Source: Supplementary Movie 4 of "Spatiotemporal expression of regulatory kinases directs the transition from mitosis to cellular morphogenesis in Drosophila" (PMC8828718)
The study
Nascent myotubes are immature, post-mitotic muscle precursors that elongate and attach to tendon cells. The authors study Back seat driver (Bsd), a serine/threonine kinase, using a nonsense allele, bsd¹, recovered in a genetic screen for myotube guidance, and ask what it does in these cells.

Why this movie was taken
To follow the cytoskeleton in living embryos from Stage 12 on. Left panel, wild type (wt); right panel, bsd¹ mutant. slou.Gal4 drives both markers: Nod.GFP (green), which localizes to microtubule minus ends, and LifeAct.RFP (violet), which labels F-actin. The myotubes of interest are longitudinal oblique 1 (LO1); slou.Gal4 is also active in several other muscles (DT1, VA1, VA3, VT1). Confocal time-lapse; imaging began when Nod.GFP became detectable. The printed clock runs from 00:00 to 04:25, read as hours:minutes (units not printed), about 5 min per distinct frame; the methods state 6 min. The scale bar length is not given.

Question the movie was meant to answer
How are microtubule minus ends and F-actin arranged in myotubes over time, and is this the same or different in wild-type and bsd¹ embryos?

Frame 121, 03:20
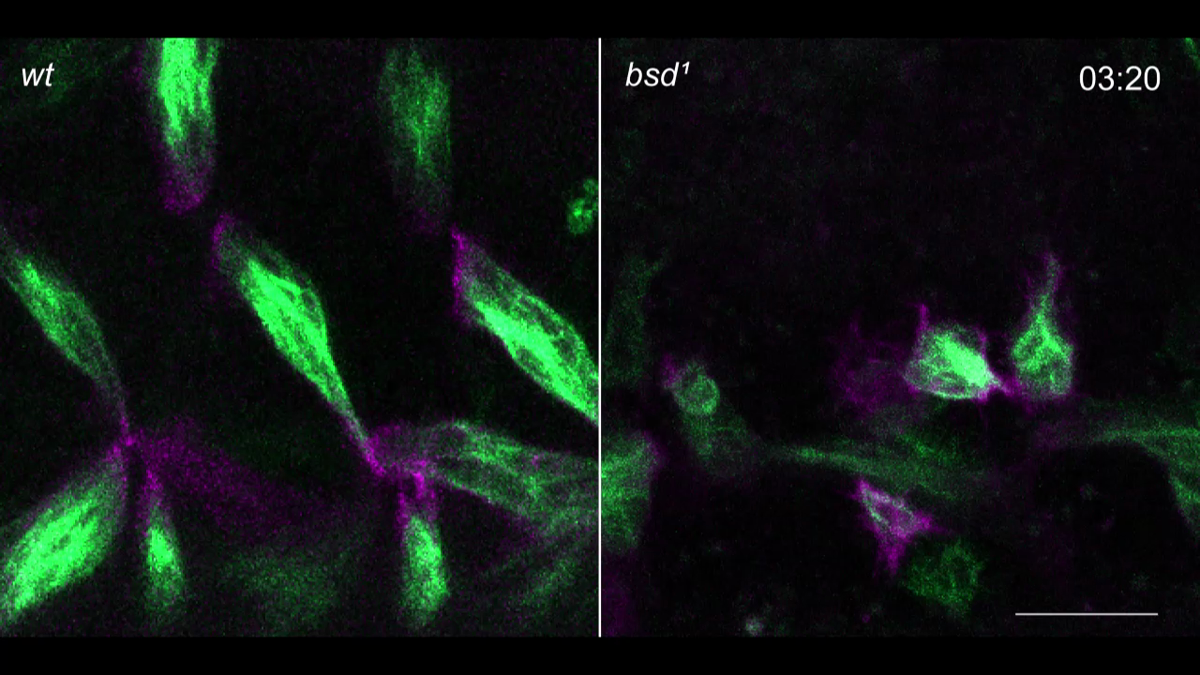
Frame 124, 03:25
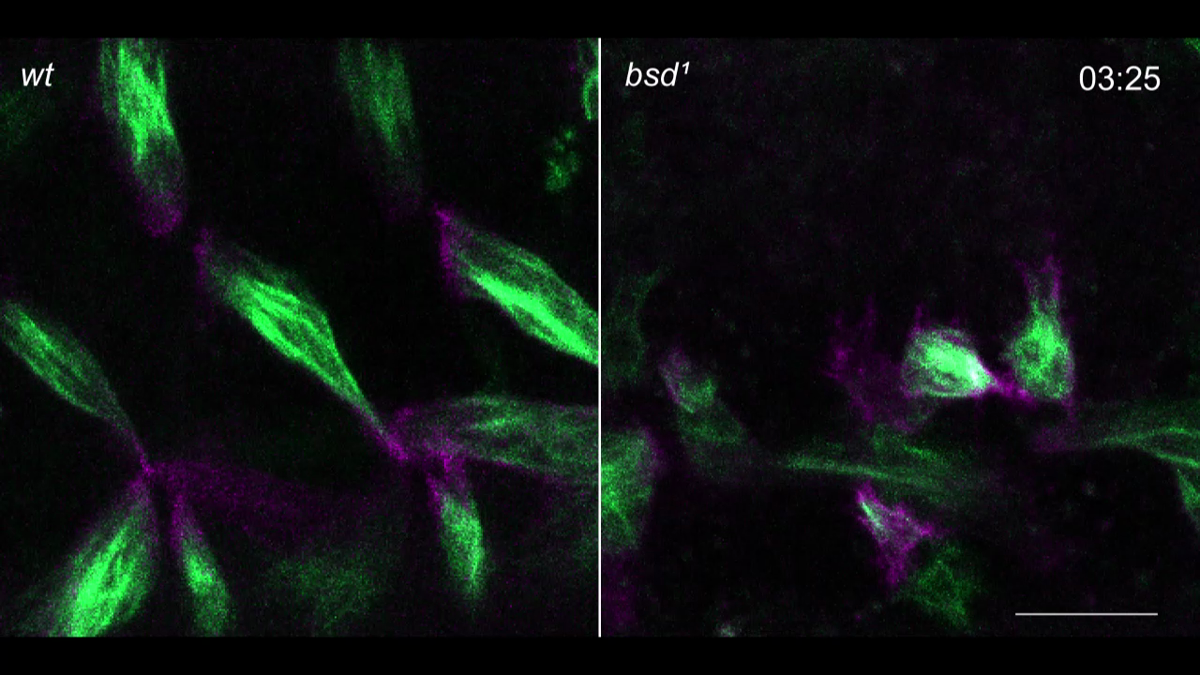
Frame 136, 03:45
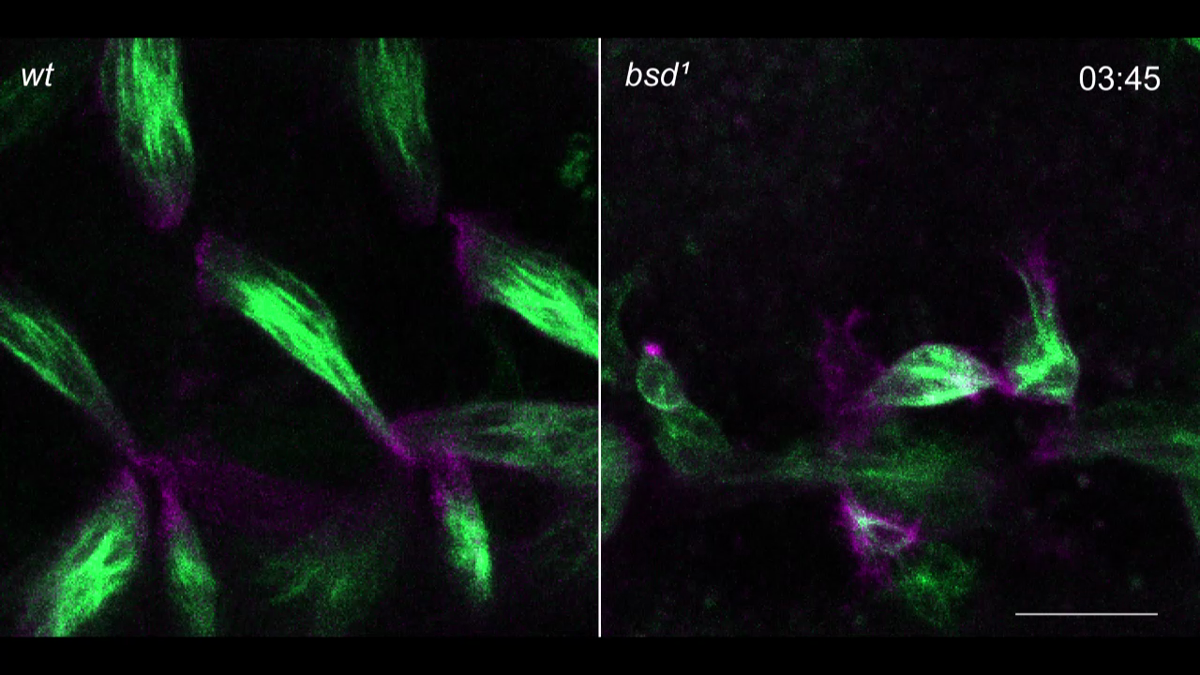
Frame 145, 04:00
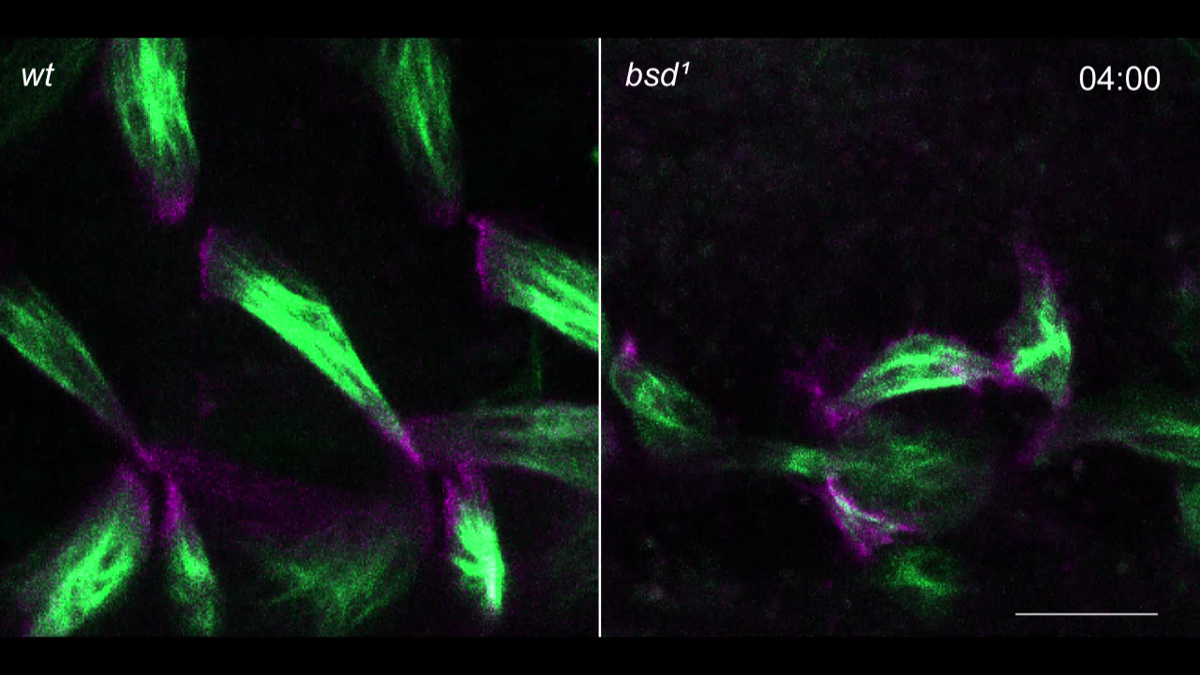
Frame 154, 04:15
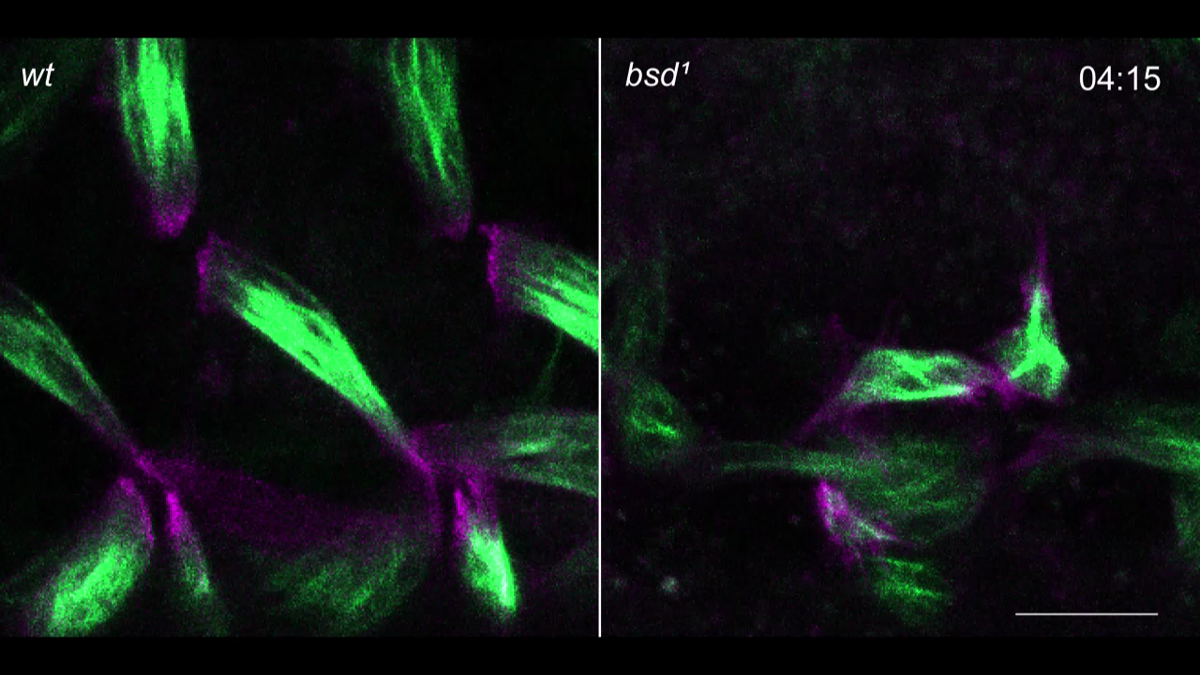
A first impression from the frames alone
Late recovery: one mutant lobe builds a lengthwise minus-end array and elongates, its partner does not. Seen: after more than an hour as a compact cell with Nod.GFP around dark ovals, one lobe changes from a Nod.GFP ring or mass (03:05-03:20) to curved and then parallel strands (03:25-04:00), lengthens over the same period and stays long to 04:25. The touching partner in the same embryo and field only briefly aligns Nod.GFP in a spike (about 03:45 and 04:15) and its body does not lengthen. Inference: loss of Bsd delays the long-axis array and makes it unreliable rather than impossible, and array order coincides with body elongation. The cause could run either way, and a shape change alone could align the array.

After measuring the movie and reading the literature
Mutant muscle cell aligns its microtubules late
In one fly embryo lacking the kinase Bsd, one muscle precursor that had stayed compact for about two hours lined up its microtubule minus ends after about 3 h 15 min, while its joined partner lined them up only in a thin spike; the paper already reports and plots such a delay.

Muscle precursors normally change from rounded cells, with minus ends at the cortex and around nuclei, to spindles with minus ends in lengthwise lines. The first reader saw one bsd1 lobe do this very late while its joined partner did not. What could not be tested comes first: there are no z-stacks, membrane or nuclear markers, or perturbations, and only one embryo.

The late change is real in 1 of 2 lobes. Nod.GFP outlines dark ovals until about 03:05, then forms converging and finally parallel strands. Coherence rises from 0.15 to 0.55, near one wild-type LO1 at about 0.6. Its half-rise precedes that of length by 25-35 min in all 20 settings, in this single cell; slow lengthening had already begun meanwhile.

The partner's body does not lengthen and stays poorly ordered, as the reader said. But its spike lasts for most of 03:20-04:25 and is aligned from about 03:45 to 04:20, not briefly; narrowness alone may cause that alignment.

Two measurements weaken the link between order and elongation. At 00:45-01:10 the two-lobed cell was already elongated with little order, so 'late recovery' follows an earlier elongated phase. And an actin-positive, Nod-poor domain already lay to the lens lobe's left: the actin span changes little while Nod.GFP advances some 65-70 px into it. That domain may be the lobe's own leading edge or another cell. Rotation into the plane is also open.

The paper covers the core. It states a delay of over 60 min and failure to maintain linear arrays. Fig. 6d's bsd1 #2 dips near 50 min, rounds up, then falls to about 0.35 near 10 degrees after 200 min; my lobe ends at 0-12 degrees and about 0.4. It is probably this cell, which is an inference. Fig. 6c shows another mutant myotube converting, while #1 goes the opposite way. Delayed and unreliable is therefore the paper's own picture.

The movies opened lack Nod.GFP and cannot test it. The nearest paper is the source itself; alignment early in elongation is also established in cultured muscle cells.

Verdict: a sound, already reported phenotype. What is left is a single-pair hint that minus-end order and cell outline are loosely coupled. 3D imaging with membrane and nuclear markers over many pairs would test it.

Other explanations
(1) Contact or shape first: the lobe is anchored at an actin-bright neck and stretched, aligning strands passively. For: strands converge on the neck from about frame 109-121; the partner's spike also aligns along its own shape. Against: coherence half-rise comes 25-35 min before length, though anchoring could precede both. About 35% as a contributor; compatible with the main account. 
(2) Rotation or flattening into the plane. For: mask area grows about 40% with little loss of width. Against: strands change progressively over many time points. About 20% as main cause; untestable without z. 
(3) Fusion with, or overlap of, a separate LifeAct-positive, Nod-poor cell. For: that domain precedes and shrinks as Nod.GFP advances; a review says multinucleate founder myotubes can fuse without Bsd. Against: no boundary seen, and it looks equally like a broad leading edge with filopodia. About 25%; untestable without membrane or nuclear markers. 
(4) Brightening or saturation: about 5%; no matching step, and the partner's body in the same field gains no order.

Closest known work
PMC8828718 (opened, source and nearest): same phenotype and movie, delay and instability stated and plotted. Left as new: only the comparison of two joined lobes, a strand-coherence measure and the actin-territory point, in one pair. PMC11417883 (opened, 2024 review): restates that Bsd directs microtubule reorganization and says multinucleate founder myotubes can fuse without Bsd; says nothing of this pair in the passages read. PMC1971230 (opened, EB3 in C2C12): microtubule alignment is an early event of myoblast elongation and EB3 loss gives short cells with disorganized microtubules; different protein, culture, no late recovery. PMC4838857 (abstract in search only): Tum/Pav bundles microtubules; a possible downstream mechanism.

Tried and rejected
Repeated or spliced frames (three-frame repeats and an end loop only); saturation; setting dependence of coherence and of the lag. Whole-mask partner measures mixed body and spike and misled me: split, the body does not lengthen and the spike does align. Segmentation of separate lobes was not reliable before frame 85. Right-lobe LifeAct height was not used, as it hits the crop edge. Movies 1 and 3 use other markers; Movie 2 (tendon cells) was not opened. Searches for the paper on founder-myotube fusion without Bsd did not return it.

